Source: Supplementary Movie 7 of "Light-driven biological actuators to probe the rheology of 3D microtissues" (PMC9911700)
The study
The authors build small 3D tissues from NIH 3T3 mouse fibroblasts in collagen I, held between flexible PDMS cantilevers. The cells carry an optogenetic probe (CRY2/CIBN): blue light brings the RhoA activator ARHGEF11 to the membrane. RhoA is a major regulator of cell contractility. They use light to probe tissue mechanics locally.

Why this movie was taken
It tests local stimulation away from the tissue centre. A square opto-RhoA tissue hangs between four cantilevers (corners). A 200 µm disc on its left side is lit with blue light at 40 s (drawn as a blue disc). Top left: brightfield. Top right: brightfield with displacement arrows from particle image velocimetry, coloured 0 to 2 µm. Bottom: strain maps along x (left, εxx) and y (right, εyy), −3 to +3%; negative is compression, positive is stretch, green is near zero. The clock runs 00:00 to 15:00, read as min:s; about 20 s per distinct frame, estimated from the frame count. Scale bar 50 µm.

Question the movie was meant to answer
How, where and in which directions does the tissue deform over time after light on one side?

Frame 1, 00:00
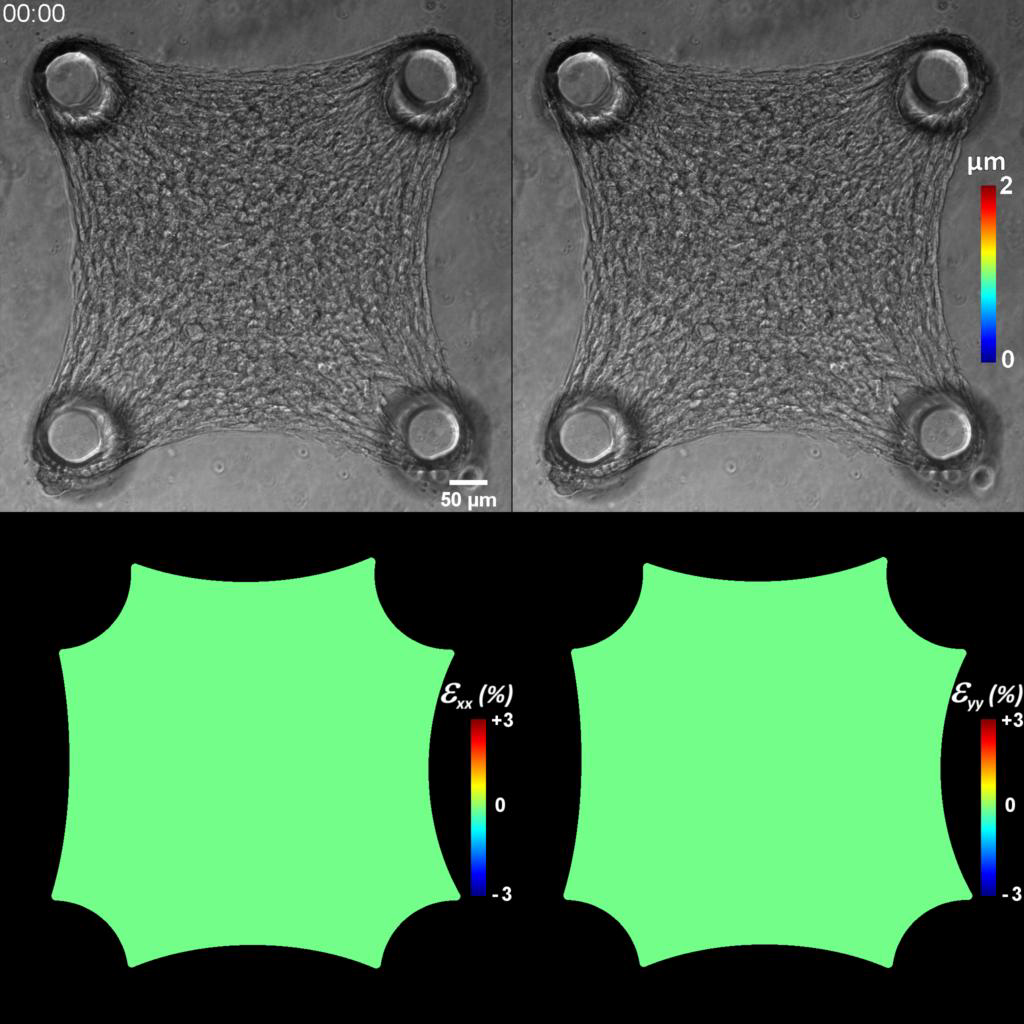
This microtissue is a slab of 3T3 fibroblasts that have compacted a collagen I gel and now hold it under tension between four flexible cantilevers. The fibroblasts pull on the matrix and on each other through actomyosin, and the bent cantilevers pull back. The tissue's free edges curve inward between the posts, as expected when contraction draws the margin in and the anchors resist. Elongated cells and fibres line these edges and fan out from the posts, probably along the main tension lines, while the centre looks granular with no clear single orientation. A stained square tissue from the same study (Supplementary Movie 8) is roughly 100 µm thick and shows the same plan: actin and collagen aligned along the sides, disorganised in the middle.

Each cell carries a light switch: blue light makes CRY2 bind membrane-anchored CIBN, bringing ARHGEF11 to the membrane, where it activates RhoA. In fibroblasts generally, RhoA acts through ROCK to raise myosin II activity and through formins to promote actin assembly. Lighting only the left side will therefore ask how an off-centre contraction is passed to unstimulated cells and matrix, whether it is directional, and whether it recovers elastically.

The tissue is now at its pre-stimulus baseline. There are no displacement arrows and both strain maps are uniformly zero, but this frame probably serves as the reference, so zero strain means no change yet, not absence of tension. The same tissue appears in Supplementary Movie 6, lit at its centre and probably filmed earlier, so this baseline may not be a naive one.

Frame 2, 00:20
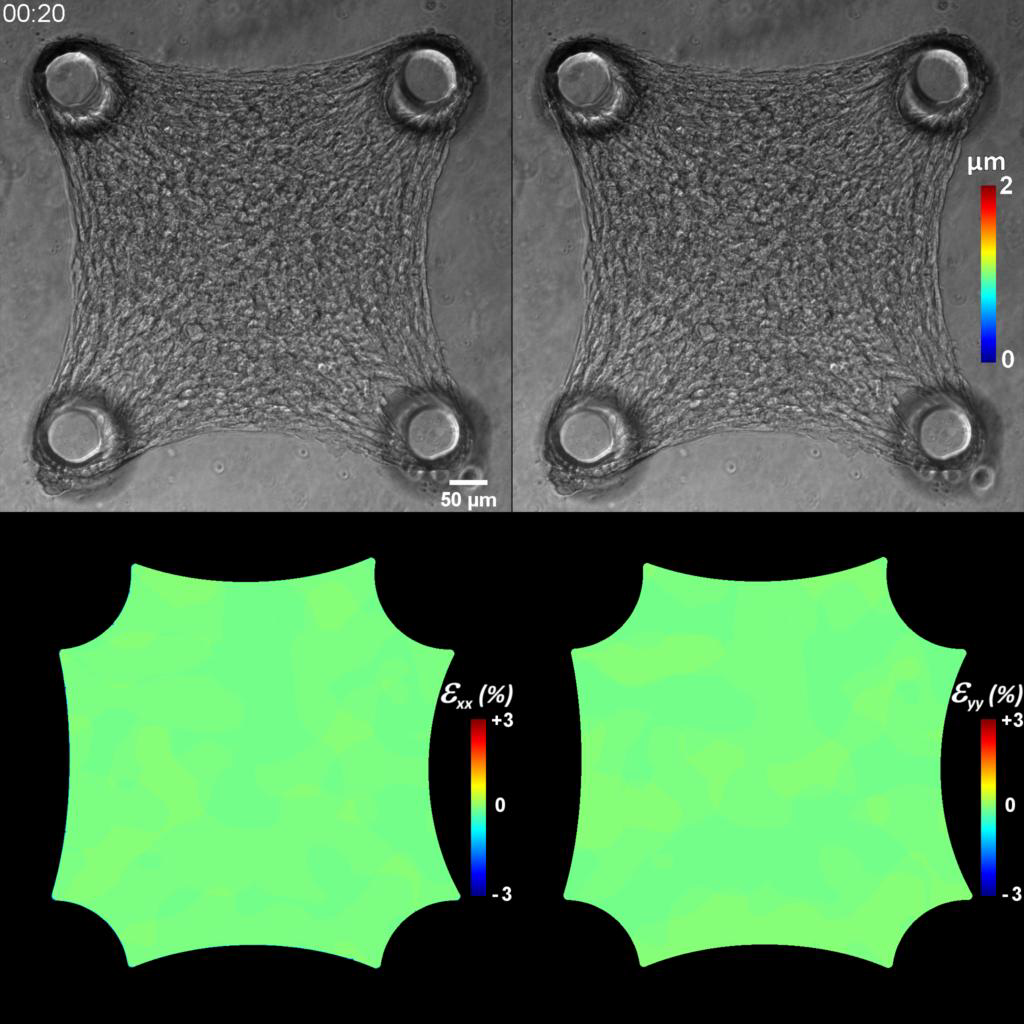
The tissue is holding a steady mechanical balance before the light arrives: the fibroblasts' resting actomyosin pull and the cantilevers' restoring force stay matched, so the posts, the curved free edges and the cell texture keep their positions over these 20 s, and no displacement arrows appear.

Both strain maps have gone from perfectly uniform to faint patches of slightly positive and negative strain, only a small fraction of a percent. This supports the idea that 00:00 is the reference frame. The patches are scattered over the whole tissue, with no focus on the left side and no matching pattern between x and y, so they are probably tracking noise, perhaps with small spontaneous cell movements mixed in. They set the floor against which a light response must be judged: a real RhoA-driven contraction should give larger strain, organised around the illuminated disc.

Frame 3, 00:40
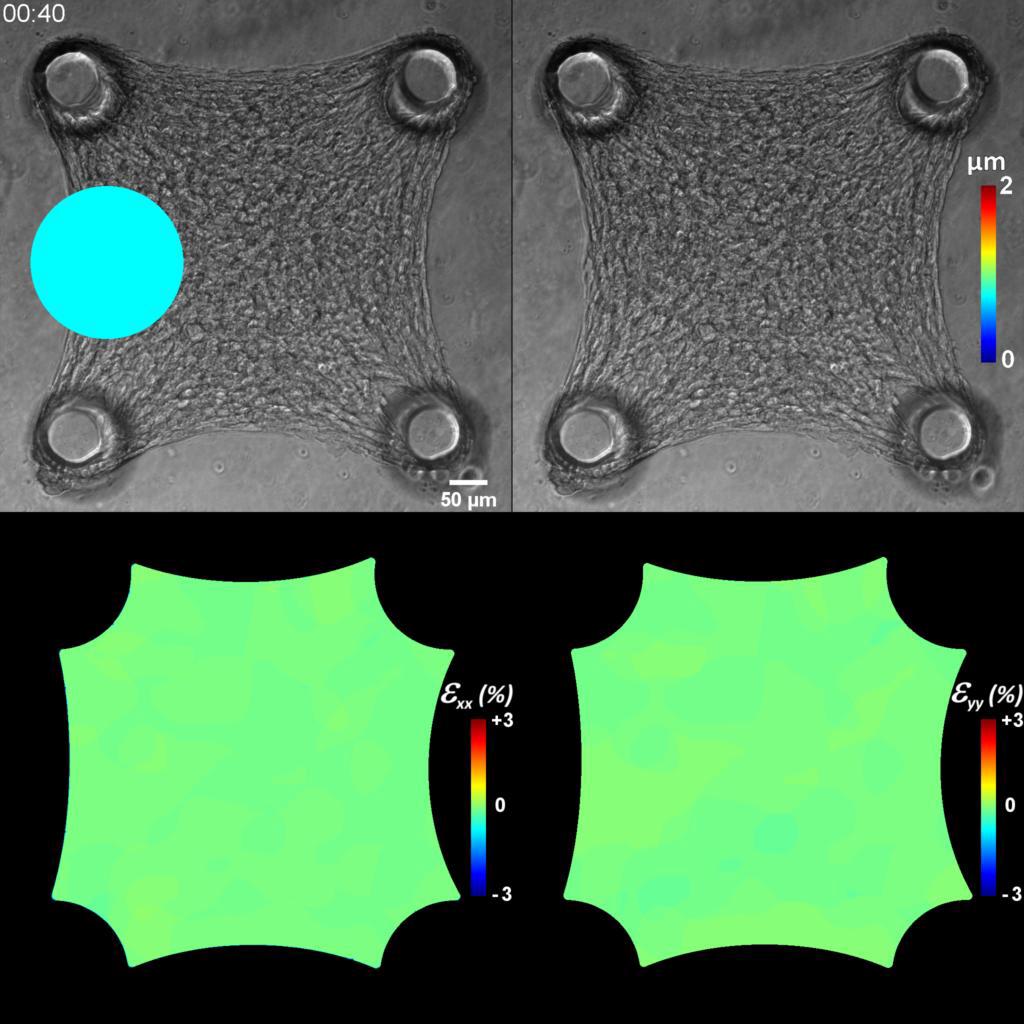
The fibroblasts on the left flank now receive blue light, but the tissue has not yet contracted measurably. The illuminated disc straddles the free edge midway between the two left posts, so it covers the aligned cells and fibres running from post to post along that margin, plus some of the less ordered interior; its outermost part falls on empty medium.

No displacement arrows appear, and the posts and visible edges hold their positions. The strain maps still show only weak scattered patches. The slightly compressive εyy spots lie mostly below the centre, outside the disc, so they look like the same noise as before.

This frame marks the moment of illumination, so no response delay can be read from it. In other cells the CRY2–CIBN recruitment of this activator takes less than 10 s (PMC5309899), and in isolated 3T3 fibroblasts with this probe force peaks about 2–3 min after a brief pulse (PMC9989885), because RhoA must still build up myosin force. Since the lit margin is aligned along y, its contraction will probably be strongest in that direction, which the εyy map can test.

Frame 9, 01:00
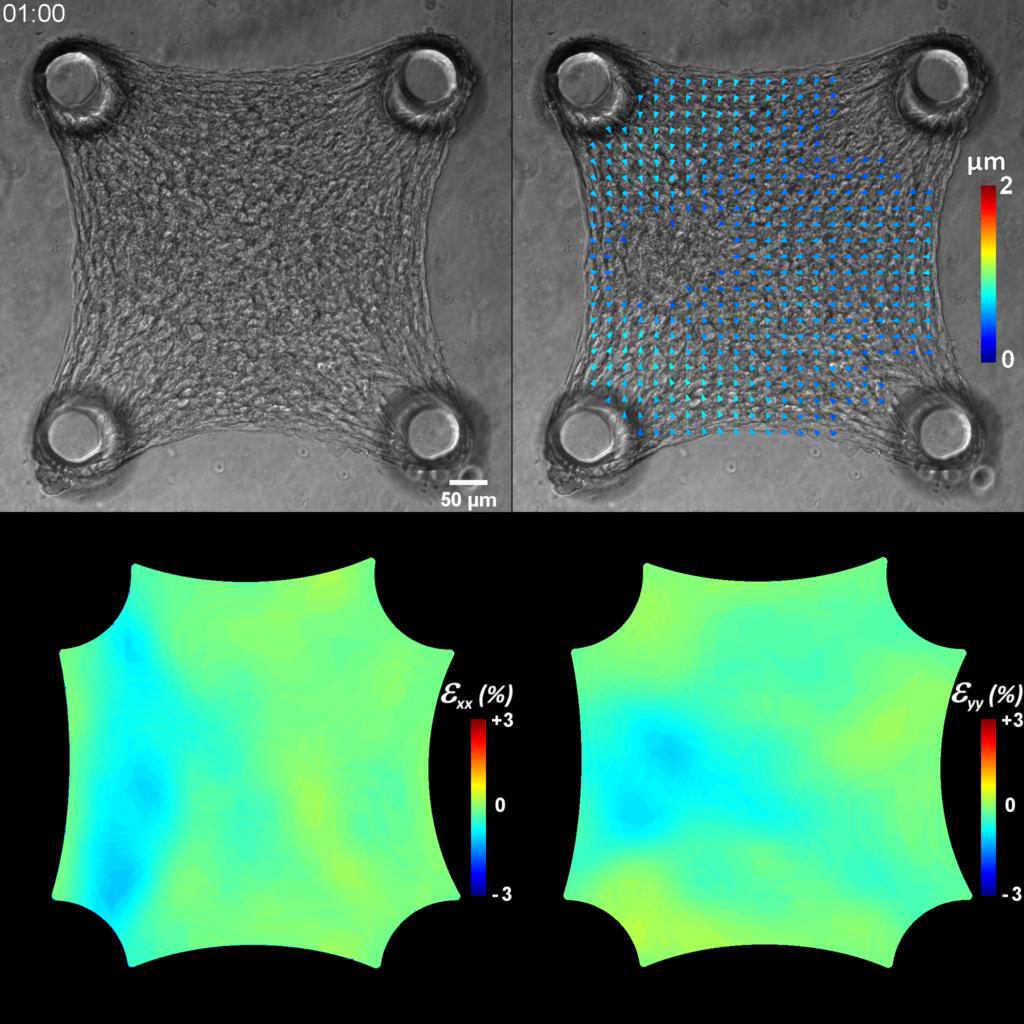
The fibroblasts on the left flank have begun to contract within about 20 s of the light, and they are already loading the whole tissue and its anchors. Both strain maps show compression of about 1% at its peak on the left, well above the earlier noise. Displacements of about 0.5–0.8 µm are largest above and below the lit zone, with a near-still patch just inside it. Together with the two-axis compression, this fits tissue converging on that point rather than drifting as a whole.

The cantilevers bend inward: the two left posts approach each other by about 0.8 µm and the two right posts by about 0.4 µm. Smaller movements also reach the unlit right side, so cell contacts and collagen must transmit the pull across the slab within 20 s. Probably RhoA–ROCK has already raised myosin force on existing actin, since this leaves little time for remodelling. Faint stretch in εxx right of centre and in εyy near the lower left post suggests passive tissue yielding.

The shapes differ: εyy compression centres on the disc and tapers inward, whereas εxx runs as a band toward both left posts, before the tissue there has stretched appreciably along y. My prediction of dominant y contraction is not yet supported, as the magnitudes are similar.

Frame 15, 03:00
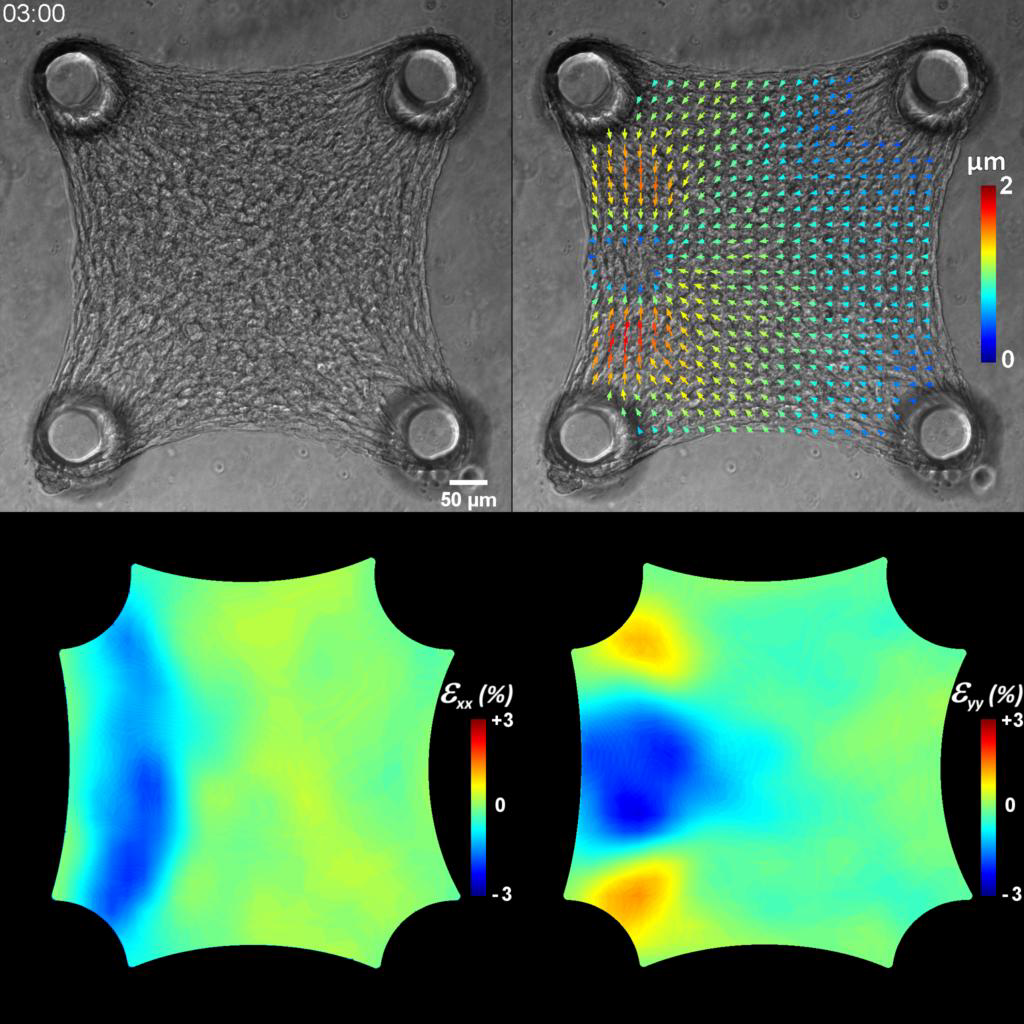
The lit fibroblasts keep shortening, although the load they put on the anchors has already levelled off. The two left posts reach their closest approach, about 1.0 µm, by roughly 02:00 and then hold, and the right pair stays near 0.4 µm. Meanwhile average y compression in the lit tissue grows from about 0.7% to 1.7%, with a peak near 2.4%. Shortening at almost constant post load fits viscoelastic tissue yielding under a sustained pull, with RhoA–myosin activity probably kept high because CRY2–CIBN complexes outlast the pulse.

Displacements reach about 1.5 µm above the lit zone and 1.8 µm below it, still converging on a nearly motionless patch. Along y, unlit tissue toward both left posts stretches by 1.1–1.4%, first near the lower post. The posts anchor these flanks, so contraction in the middle must lengthen them in series.

Along x, the lit tissue shortens less, about 1.1% on average, and the deepest compression lies in the unlit flank near the lower left post. That x band was present before the flanks stretched, so it is not simply Poisson narrowing. The free edge has moved inward while the interior is towed toward it, so the flanks are probably squeezed between a tightened margin and the pulled interior. The right side moves leftward by 0.4–0.8 µm with little strain. The y bias gives the aligned-edge prediction some support, though anchoring geometry could also contribute.

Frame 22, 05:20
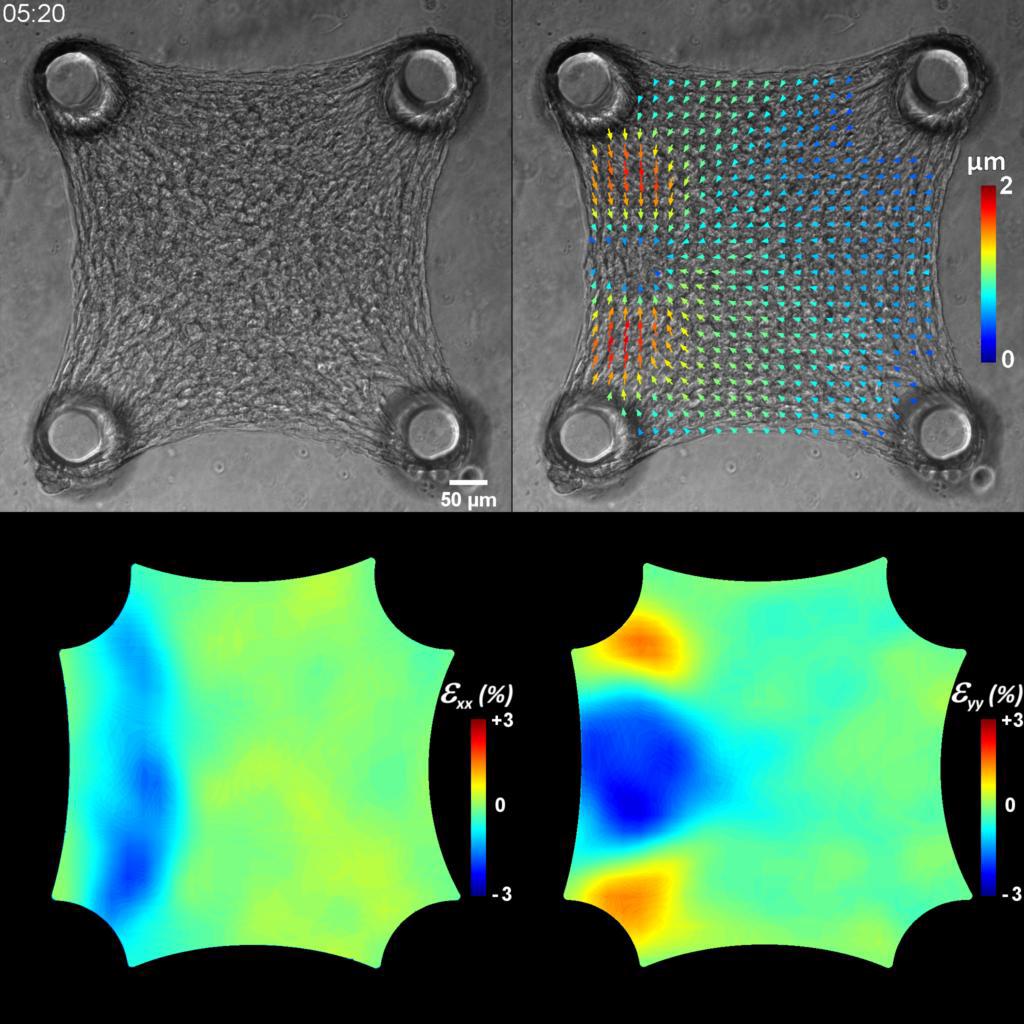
The lit fibroblasts hold their shortening along the post-to-post axis while the shortening across the tissue begins to relax. Peak εyy compression stays near 2.5%, its lit-zone average cresting at about 1.9% around 04:20, and the flanks toward the left posts stretch further, to about 1.6%. Motion toward the disc centre strengthens until about 04:20, mainly above the disc, then eases slightly.

εxx peaks earlier, near 03:20, and its lit-zone average then slips from about 1.1% to 0.95%. At the free edge inside the light the tissue shortens by about 1.5% along y but only 0.4% along x. The leftward towing of the middle and right tissue shrinks, and the left posts start to move apart, so the total pull is already falling while y strain is held.

When this same tissue is lit at its centre (Supplementary Movie 6), it shortens almost equally on both axes, by about 1.7–1.9% on average. The side therefore does not contract unusually hard along y; what is special is its weak, early-fading x contraction. Cells aligned with the margin probably pull little across it, which favours the aligned-edge prediction. The free boundary and the unlit tissue pulling back from the right could also contribute.

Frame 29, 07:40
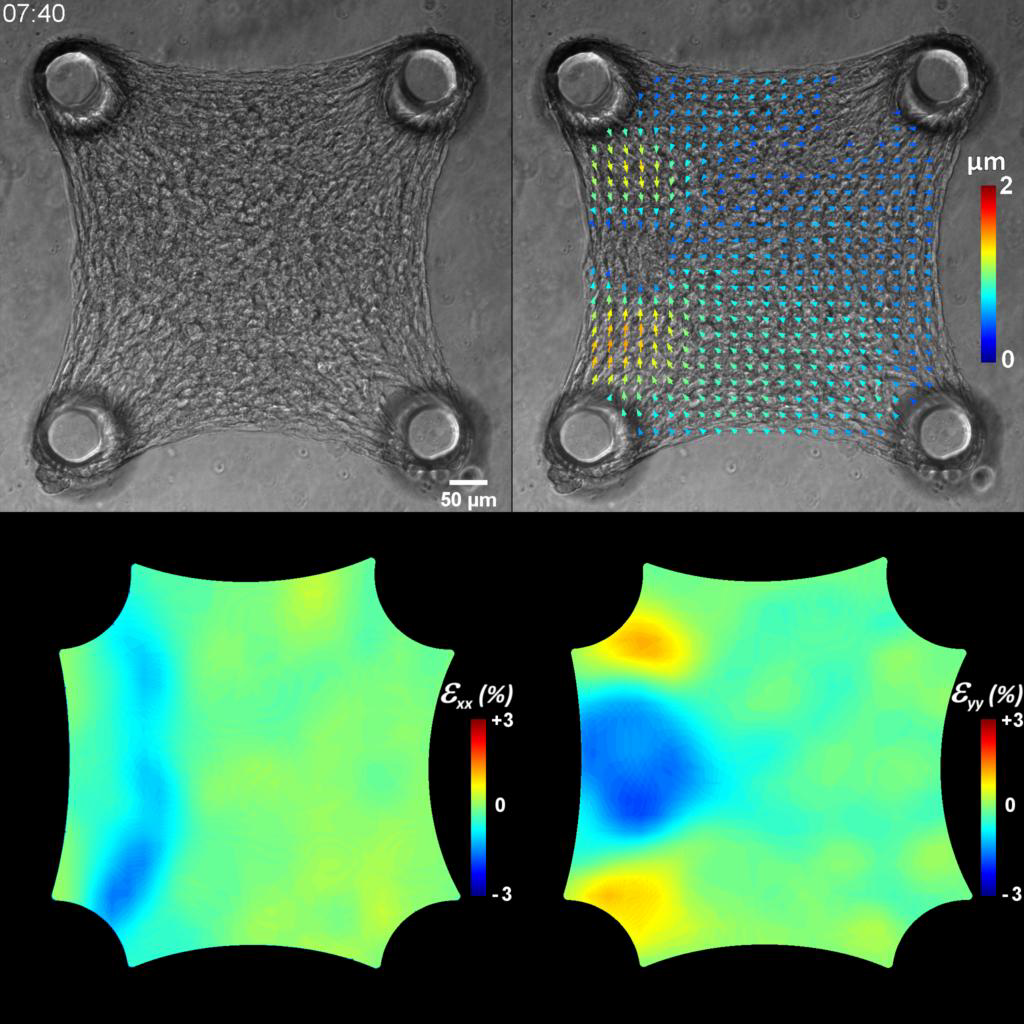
The lit fibroblasts are now losing their extra pull along both axes, and the tissue is springing back. Displacements toward the disc fall steadily, from roughly 1.7–1.8 µm to 1.2–1.4 µm. Peak εyy compression drops from about 2.5% to 1.9%, the stretched flanks near the left posts lose about a quarter of their stretch, and the left posts move apart again, from about 0.8 to 0.6 µm of inward approach. The lit tissue still keeps about three quarters of its peak y compression but only just over half of its x compression, so the y axis relaxes more slowly without escaping relaxation.

Probably CRY2–CIBN pairs are separating in the dark (about 5 min in other cells, PMC5309899), ARHGEF11 is leaving the membrane, and phosphatase is switching myosin off. Because the contracted zone and its flanks fade together in place, stored elastic tension in the flanks, matrix and posts probably drives the return.

Recovery is uneven: tissue above the disc and in the upper interior returns faster, while the lower half stays displaced and εxx compression lingers near the lower left post. Local differences in fibre alignment or stiffness could explain this.

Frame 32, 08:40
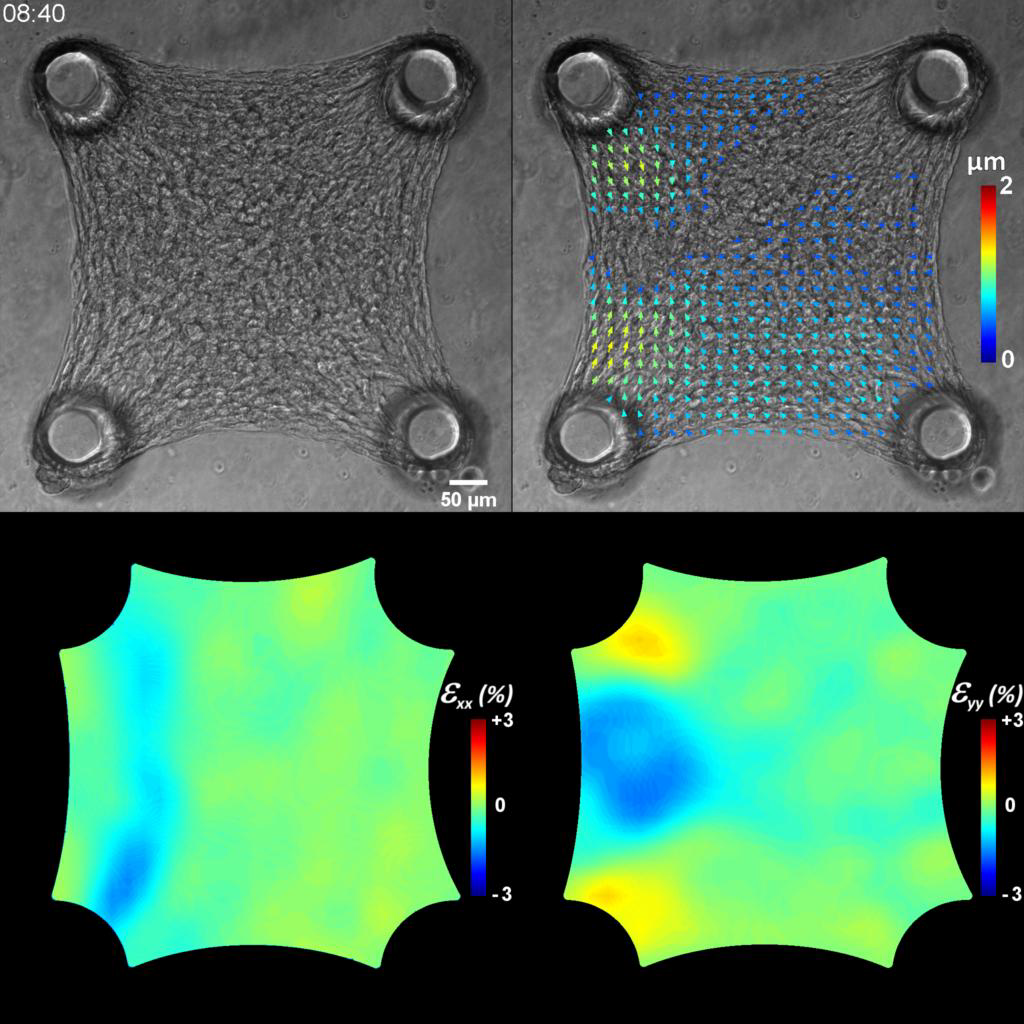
The lit fibroblasts keep losing their extra myosin pull, and the tissue continues its slow, smooth recoil. Displacement toward the disc eases to about 1.15 µm above it and 1.2 µm below. Peak εyy compression falls from about 1.9% to 1.55%, stretch in the flanks drops to around 1%, and the left posts keep moving apart. Active zone, stretched flanks and anchors still unload together, as expected if elastic strain is being returned, and the gradual pace fits RhoA signalling decaying over minutes rather than a sudden release.

From the inner side of the disc toward the upper right post, motion slips below the plotted threshold of about 0.4 µm. Tissue there had been displaced only slightly more than that, so this marks weaker towing rather than full release. The lower middle and lower right still sit about 0.6–0.8 µm from their start with little strain, so they are shifted more than deformed. εxx has faded along most of its band but persists near the lower left post at about 1.4%; lingering contraction or incomplete recoil could explain both.

